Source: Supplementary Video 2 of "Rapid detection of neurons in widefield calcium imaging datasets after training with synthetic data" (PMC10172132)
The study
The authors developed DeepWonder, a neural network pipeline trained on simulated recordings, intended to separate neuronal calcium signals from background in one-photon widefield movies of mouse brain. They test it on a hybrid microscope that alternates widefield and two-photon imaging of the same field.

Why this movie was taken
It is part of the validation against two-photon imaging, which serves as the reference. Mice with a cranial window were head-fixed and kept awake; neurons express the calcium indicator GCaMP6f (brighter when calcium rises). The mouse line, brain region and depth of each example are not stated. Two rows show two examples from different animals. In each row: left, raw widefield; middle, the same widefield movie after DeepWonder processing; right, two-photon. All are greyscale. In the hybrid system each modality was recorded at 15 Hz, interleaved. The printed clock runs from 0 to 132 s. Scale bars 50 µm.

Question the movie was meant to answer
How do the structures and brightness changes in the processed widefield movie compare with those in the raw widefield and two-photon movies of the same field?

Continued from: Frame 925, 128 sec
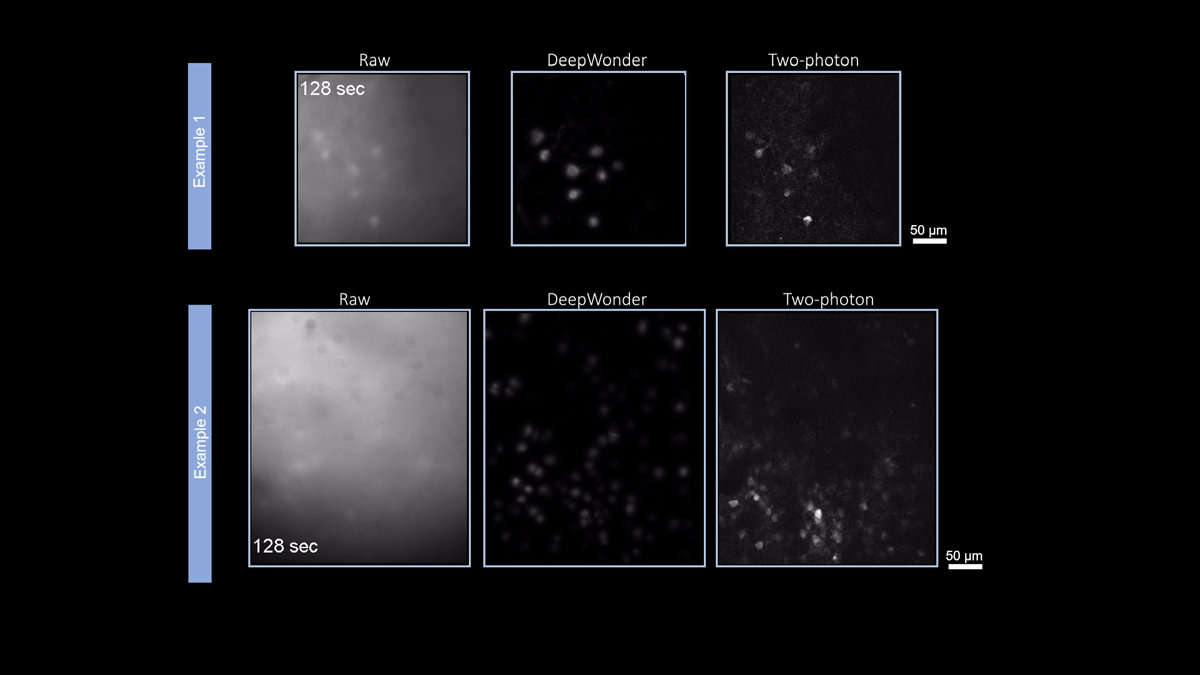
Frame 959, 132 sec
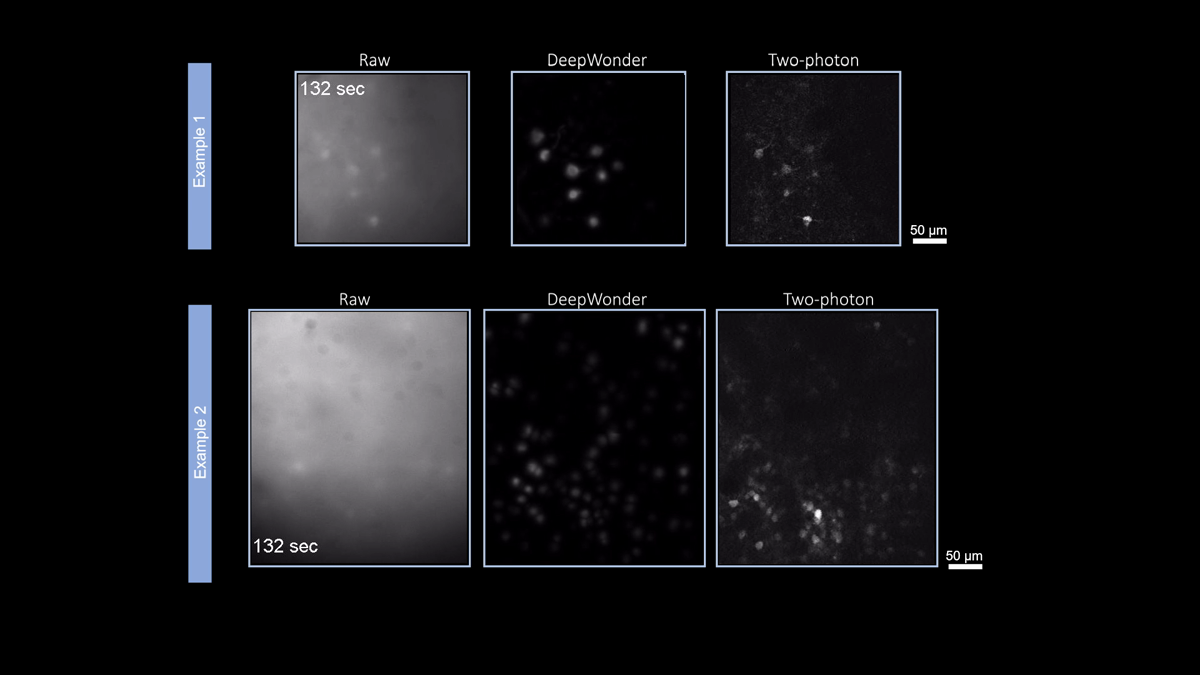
In Example 1, the lowest neuron fires again before its earlier calcium has fully cleared. Its soma brightens around 130 s in raw and two-photon and more modestly in DeepWonder, while two-photon briefly shows long branching processes lit, probably by back-propagating spikes. By 132 s the raw signal has fallen, though the two-photon soma stays bright. The upper of the two upper-left somata meanwhile keeps fading in raw and two-photon after its event near 126 s; DeepWonder had already returned it to rest, again cutting off the slow tail.

In Example 2, sparse firing continues to the end. A lower-middle DeepWonder soma rises at about 130 s at the position of the brightest dense-cluster cell, with a raw glow, so that cell is detected, but its DeepWonder signal falls sooner than in two-photon. The right-edge cell fires near 130 s with a modest two-photon match. An upper-right soma peaks near 131 s, visible but fainter in two-photon, and a lower-left cell brightens by 132 s in raw and DeepWonder, its match uncertain. Timing of onset thus remains more reliable than amplitude or decay.

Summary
In these awake mouse brains, spikes admit calcium through voltage-gated channels and GCaMP6f brightens; clearance then dims it. Firing was mostly sparse and passed between neurons. In Example 1, bursts alternated with quiet spells and with group activity near 33 s and 53–55 s, when neuropil also brightened. Of the two upper-left neurons, the upper fired often and the lower only at 97 s. Of two right-central neurons, the lower burst at 62 s and the upper at 120 s. The lowest neuron fired repeatedly, including 130 s. Two-photon often showed processes brightening with their somata, probably because back-propagating spikes carried calcium into dendrites.

In Example 2, many cells fired in staggered fashion. A diffuse surge at 80–82 s recruited several resolved somata, then receded while others fired in turn, as at 86 s. The raw haze rose and fell with the two-photon neuropil, so it probably mixed activity within and outside the plane, with blood-volume or focus changes possible. By 132 s both fields were back to mostly low, sparse activity.

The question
DeepWonder removes most haze and shows compact somata; at 0 s in Example 2 it reveals dozens that are nearly hidden in raw. Its events are largely real: nearly all of 77 checked in Example 2 coincide with a two-photon rise at the same place, though often a faint one, probably from cells mostly outside that plane.

The reverse is weaker. Many smaller two-photon events barely register, especially near the dark lower border, where some bright somata are missed. Large transients scale well, but small ones shrink and slow decays are cut short. DeepWonder also shows each cell at a constant resting brightness, so Example 1's upper-left soma looks conspicuous at 46 and 86 s without being active. Most dendrites are omitted. Full accuracy needs spike-calibrated traces.

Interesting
1. Example 1 neurons became active together near 33 and 53–55 s, though they usually fired separately. Both times the lowest cell rose first and the others followed within about 1.2 s. Shared input or an arousal change could recruit them. I am fairly confident of the co-activity, but not of its cause or of a leader, since the lowest cell fires often. Recording pupil, movement and local field potential, and comparing synchrony with shuffled traces, would test this.

2. Processes brightened with their soma and usually faded sooner, halving in about 0.6–1.1 s against roughly 2–4 s in most somata, for example at 55 and 97 s. Faster clearance from thin dendrites could explain it, although display saturation lengthens some somatic decays. Confidence is moderate. Fast two-photon scans of soma and dendrite during patch-recorded spikes would test this.

3. Example 2's haze surged by about 15% within about a second at 80–82 s, while some resolved cells brightened and others dimmed. This may be broad activity across depths. Confidence is moderate: neuropil in the two-photon plane tracks the haze through the movie, but focus or blood volume could contribute. Volumetric imaging, with a calcium-independent fluorophore and haemodynamic measurement, would test it.

